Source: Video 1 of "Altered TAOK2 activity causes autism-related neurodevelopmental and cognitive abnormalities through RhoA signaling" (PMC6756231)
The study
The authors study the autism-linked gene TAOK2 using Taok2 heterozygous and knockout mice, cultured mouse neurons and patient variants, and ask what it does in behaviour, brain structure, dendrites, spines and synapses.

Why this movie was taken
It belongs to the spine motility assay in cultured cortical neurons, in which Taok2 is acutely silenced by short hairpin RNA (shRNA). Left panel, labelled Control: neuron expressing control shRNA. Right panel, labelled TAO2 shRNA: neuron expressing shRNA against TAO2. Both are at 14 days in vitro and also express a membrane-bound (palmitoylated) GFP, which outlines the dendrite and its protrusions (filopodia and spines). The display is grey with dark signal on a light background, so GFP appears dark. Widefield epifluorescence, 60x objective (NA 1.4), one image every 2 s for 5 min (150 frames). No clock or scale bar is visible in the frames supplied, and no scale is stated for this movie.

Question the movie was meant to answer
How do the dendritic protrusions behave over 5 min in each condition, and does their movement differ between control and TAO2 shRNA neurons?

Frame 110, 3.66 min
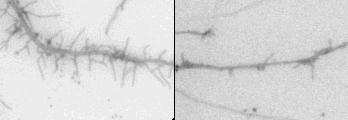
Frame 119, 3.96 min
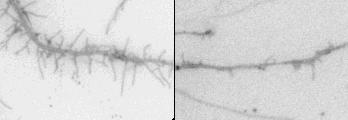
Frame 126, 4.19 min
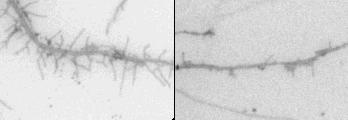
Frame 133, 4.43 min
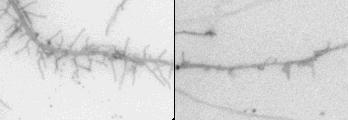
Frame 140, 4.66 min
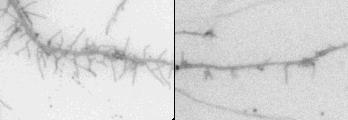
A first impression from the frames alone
A membrane bulge travels along the shaft before it parks and becomes a filopodium. Frames: the swelling begins beside the long filopodium, stands apart from it by 3.96 min, shifts farther along the shaft as a triangle until about 4.4 min, and then stays in place as its base empties into a thin process. Earlier short-lived attempts arose closer to the long filopodium. This refines the fixed hotspot reading in the notes: the attempt that lasted was the one that moved away. Inference: a migrating branched-actin patch may consolidate into bundles once it stops. Alternatives are successive separate bulges or membrane pushed along the shaft.

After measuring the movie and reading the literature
A sliding membrane bulge becomes a dendritic filopodium
In one neuron with the autism-linked kinase TAOK2 silenced, one small bulge on the edge of a dendrite slid sideways for about half a minute, stopped, and narrowed into a thin finger that lasted to the end of the movie, while the other sliding structures in the same cell did not found a lasting finger.

Two tests came out against the wider claim or could not be run. The suggested rule that moving away makes an attempt last fails: of three directed tracks in this neuron, one founded a lasting filopodium. And the carrier cannot be tested, because only membrane GFP was imaged.

What is seen is one event in one neuron. Dendritic filopodia are usually scored as fingers that lengthen or shorten from a fixed base. On this TAOK2-silenced dendrite a web of membrane built up beside an old, shortened filopodium (frames 108-114) and by frame 115 had separated into a part that stayed and a part that moved. The moving part slid about 15 px along the lower edge in 30 s, from x=300 to 285, growing into a triangle. It stopped, and between frames 131 and 140 its base narrowed from 10.8 to 4.8 px and its flux fell about fivefold. The process was still there at the last frame, although its base had widened again to 9 px. The peak was unbroken, the leading edge advanced steadily and drift was under half a pixel, so separate bulges are unlikely from frame 115. The peak jumps at frames 122-123 and leaves a rear shoulder, so the motion is growth in front with loss behind. Before frame 115 the question stays open.

Other structures break the rule. An upper-edge swelling moved from x about 205 to 229 and faded; the late filopodium at x=208 arose in place and persisted. Earlier attempts did sit nearer the old filopodium.

A linker that recovers the known bulge found lateral movement of 9 px or more in 2 of 6 panels: TAO2 shRNA (3 tracks) and A135P (3), and in none of two controls, TAO2B or P1022*. In A135P a finger separates from a filopodium base and moves away, later meeting it again at the tip. This matches the conditions with raised motility in the paper, but with one neuron per condition, a crowded control and settings changed after a first linker failed, it is only a lead.

A moving actin patch is the likeliest carrier by analogy: fly-dendrite actin blobs travel, stall and give a branch, and actin patches precede most exploratory filopodia. Fascin bundling is less likely.

Supplementary Fig. 11h shows this dendrite at three times and marks the finished filopodium, without the sliding or narrowing. It is a real single event, a membrane-side mammalian example of a known move-stall-sprout behaviour, with an unproven link to TAOK2.

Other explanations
1. Successive separate bulges. For: a web joins the old filopodium and the oblique finger in frames 108-114; the peak jumps at frames 122-123; a rear shoulder lingers. Against: unbroken strong peak and steadily advancing leading edge from frame 115. About 0.1 for the main travel, 0.4 for the earliest leg.
2. The pre-existing oblique finger (x 298 -> 295, frames 98-113) is the seed; it fills with membrane and its base slides. For: the bulge emerges next to it. Compatible with the best explanation; about 0.4 that it contributes.
3. Membrane or organelle pushed along inside the shaft. For: membrane label, and a faint oblique band in the shaft kymograph. Against: the bulge lies outside the shaft, with fans and tips. About 0.1.
4. A flap rotating through focus, or compression. Widefield cannot exclude depth. Against: stable neighbours, small drift. About 0.05.
5. A specific consequence of reduced TAOK2 function. For: directed tracks in the two conditions with raised motility in the paper. Against: one neuron per condition, different dendrite calibre, a crowded control that could hide tracks, thresholds set after a first linker failed. About 0.25.

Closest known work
Nearest: PMC6168249 (passages opened). Actin blobs in Drosophila da-neuron dendrites propagate both ways (average 1.4 µm/min with LifeAct), stall, and a branch emerges there; 83% of new class IV branches had a prelocalised blob, some from neighbouring retracting dendrites. Same: move, stop, sprout, here too near a retracting process. Differs: fly branches, labelled actin in the shaft, no TAOK2. What is left as new: one membrane-side, mammalian filopodium example.
PMC4381785 (passages opened): in cultured neurons actin patches precede 89% of exploratory filopodia, with convoluted membrane nodes. Differs: no lateral travel in the passages read.
PMC9998662 (passages opened): cortical dendritic filopodia as lamellipodia-like branched-actin protrusions, with flares and proto-protrusions. Differs: no travelling bulge in the passages read.
PMC4805541 and PMC5741660 (abstract openings only): actin waves along neurites of young neurons.
PMC4407996 (opening only): MST3 phosphorylates TAO1/2 in spine synapse development.

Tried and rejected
A first track linker (step limit 3 px) missed the bulge that is plain in the kymograph, so its near-empty result (1 track in TAO2 shRNA, 1 in A135P, none elsewhere) was not used. A wider linker (step 7 px) recovers it; because its settings changed after the first failed, the counts are exploratory. One A135P track (frames 32-45) runs up to a brightness step visible in that kymograph and is less secure. Travel of a lower-edge bump (x 190 -> 198, frames 114-122) into the x=208 filopodium was rejected: the signal is absent for most of frames 123-132. Video 3 kymographs carry a different label and could not test the idea. Converting to µm/min was abandoned for lack of a reliable scale.

